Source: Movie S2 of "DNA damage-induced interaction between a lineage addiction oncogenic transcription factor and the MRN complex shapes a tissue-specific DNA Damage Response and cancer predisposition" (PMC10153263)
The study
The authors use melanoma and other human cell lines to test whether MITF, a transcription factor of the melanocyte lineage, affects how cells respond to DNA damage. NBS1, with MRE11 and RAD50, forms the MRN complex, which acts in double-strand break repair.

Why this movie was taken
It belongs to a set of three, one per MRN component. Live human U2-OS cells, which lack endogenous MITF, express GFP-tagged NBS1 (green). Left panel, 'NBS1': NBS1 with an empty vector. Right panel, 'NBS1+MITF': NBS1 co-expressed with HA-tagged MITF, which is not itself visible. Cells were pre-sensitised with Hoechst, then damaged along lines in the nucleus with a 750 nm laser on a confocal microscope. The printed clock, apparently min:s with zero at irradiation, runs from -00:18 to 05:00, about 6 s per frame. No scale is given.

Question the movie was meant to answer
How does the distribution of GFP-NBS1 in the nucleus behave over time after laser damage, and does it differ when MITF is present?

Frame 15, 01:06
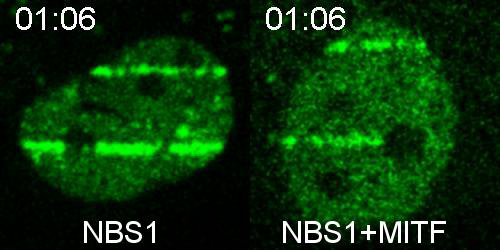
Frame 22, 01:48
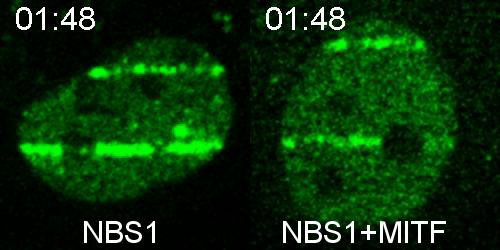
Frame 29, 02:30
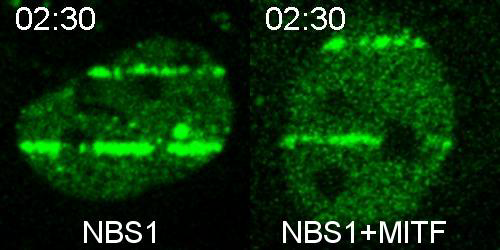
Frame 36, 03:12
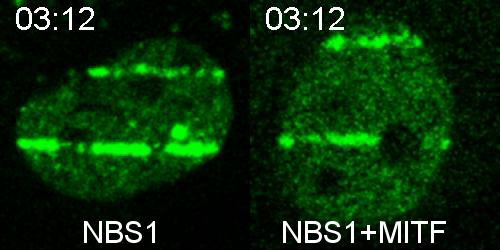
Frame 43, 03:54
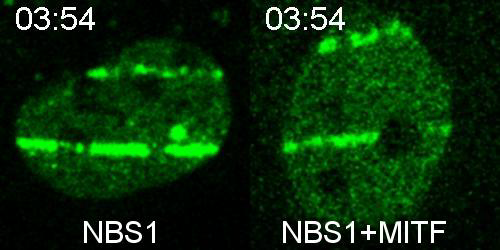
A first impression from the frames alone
One off-track compact NBS1 body grows while the other foci vanish. Seen: a compact focus becomes prominent by about 00:54, grows until about 02:00, and stays round and bright to 05:00, beside the line rather than on it. It is displaced from the brightest earlier focus in that region, which fades as it appears. This opposite behaviour within one nucleus cannot be uniform bleaching or uniform capture. Ideas (inference): one body lies close enough to the breaks to join the response; earlier foci or broken ends merge into it; NBS1 condenses at an ALT body; or a body moves into focus.

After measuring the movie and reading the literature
A faint NBS1 spot beside laser damage grows
In one laser-damaged nucleus, one faint pre-existing spot of the repair protein NBS1, just under 2 micrometres from the damage line, grew into a large round body within about two minutes while the three brightest earlier spots faded, though at least three other off-line sites also brightened.

The tests that would settle the cause cannot be run: there is no z-stack, no break, PML or telomere marker, and no unirradiated sequence beyond 18 s. What follows is one nucleus.

Laser-cut breaks gather NBS1 on a line. In this vector cell NBS1 also gathers in a round body beside it. The body widens to nearly 2 um and rises later than the line, with half-rise near 66 s against 6 s, though saturation blurs these times. How much it gains depends on the measure: about 6-7-fold in a wide circle, about 3-fold in a small one with local background, about 2-fold in filtered contrast.

The first reader's account needs two changes. First, the body has a precursor. A fainter focus, fourth strongest of 45 local maxima before irradiation, is tracked into it, always 16-18 px, about 1.7 um, from the line's centre. Second, it is not alone: at least three other off-line sites brighten, one only transiently and one across the line; one of them had almost no precursor. The three brightest original foci do fade, gradually, by 78-98% in contrast while nucleoplasm falls 43%. So among four clear starting foci, three fade and one grows.

Two measurements cut against a simple story. Focus B lies as near the line as the body but fades, so nearness is not enough. And the signal budget does not exclude transfer from fading foci: wide circles favour an outside source, small circles allow A and B to supply everything. Faint patches lie between B and the body at frames 10-12, but no focus is seen travelling. A change of focus of the whole nucleus is unlikely, since area and centroid hardly change; movement of the body alone in z remains possible.

My reading, at about 0.5, is delayed recruitment to a minor existing focus, mainly from the shared pool. Cause and identity are untested.

It is absent from the NBS1+MITF nucleus and from four nuclei in the MRE11 and RAD50 movies, which are shorter or noisier; one rising RAD50 spot near the image edge was not resolved. Fig. 3E shows this same nucleus to 60 s and plots stripes only; I found no mention of off-line bodies. The nearest opened paper reports MRN-concentrating MRNIP condensates moving to laser damage. Growth in place beside the line is what remains, as a single case of a known kind.

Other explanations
1) Body moves into the focal plane, about 0.17. The decisive z-stack cannot be run. FOR: single plane; a faint precursor could be an out-of-focus object. AGAINST: nuclear area within about 1% in frames 4-25 and centroid drift 2-3 px, smooth rise to a plateau, other sites also rise. A local z shift is not excluded.
2) Merging or transfer from earlier foci, mainly B, about 0.17. FOR: faint patches bridge x190-204 at frames 10-12 as B fades and the body starts. Budget is inconclusive: with large circles the gain (about 34,000) exceeds A+B (about 27,000, smaller circle) but would not exceed A+B plus a similar C; with the small circle A+B (about 18,000) exceeds the gain (about 5,000-7,000). AGAINST: A fades in place and no tracked focus travels to the body.
3) Damaged chromatin bulging from the line, about 0.04. AGAINST: site separate by 16-18 px throughout.
4) NBS1 condensation at an ALT-PML body without local breaks, about 0.1. FOR: round and compact; U2-OS is an ALT line (established knowledge). AGAINST: three brighter candidate bodies do the opposite; no marker.
5) Display or bleaching artefact, about 0.02. Saturation exaggerates shape and timing, but the early rise (to 48 s) is unsaturated and bleaching has the wrong sign.

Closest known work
Nearest: PMC9098523 (passages opened): MRNIP condensates concentrate MRN and, in HeLa, move to microirradiated sites rather than form new puncta; droplets fuse. Same: compact MRN-linked bodies respond to laser damage. Left as new: a body that grows at its own site beside the line, seen with NBS1 in one U2-OS nucleus, while brighter foci fade.
PMC3582506 (passages opened): NBS1-GFP accumulates to saturation at ion damage in U2OS; separates spontaneous from induced foci; fate of spontaneous foci not found in the passages read.
PMC10259794 (passages opened): NBS1-GFP foci in U2OS, late rise in area and intensity read as NBS1 reassortment to large foci; hours, no laser line.
PMC4756852 (passages opened): high-density NIR-laser breaks give pan-nuclear gammaH2AX; no off-line NBS1 body in what I read.
PMC3712194 (passages opened): NIR-laser review; none found.
PMC449779: not openable, so the most relevant older Nbs1 work is unchecked.

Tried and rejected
Emergence from nothing: rejected, precursor present. 'Only one body grows': rejected, three other off-line sites rise. Uniform bleaching: rejected, opposite signs. Whole-nucleus focal shift: not supported. WITHDRAWN from my first draft: that the 6-7-fold gain is a lower bound, and that signal budget rules out fusion; both depend on circle size and background, and the small-circle measurement goes the other way. Mistakes set aside: first coordinate for C (72,118) replaced by (73,92); A's moving track jumps to the body after about 3 min, so fixed-site DoG was used; the top-line trace in a check used wrong rows; in a check captions and line ends gave spurious maxima.

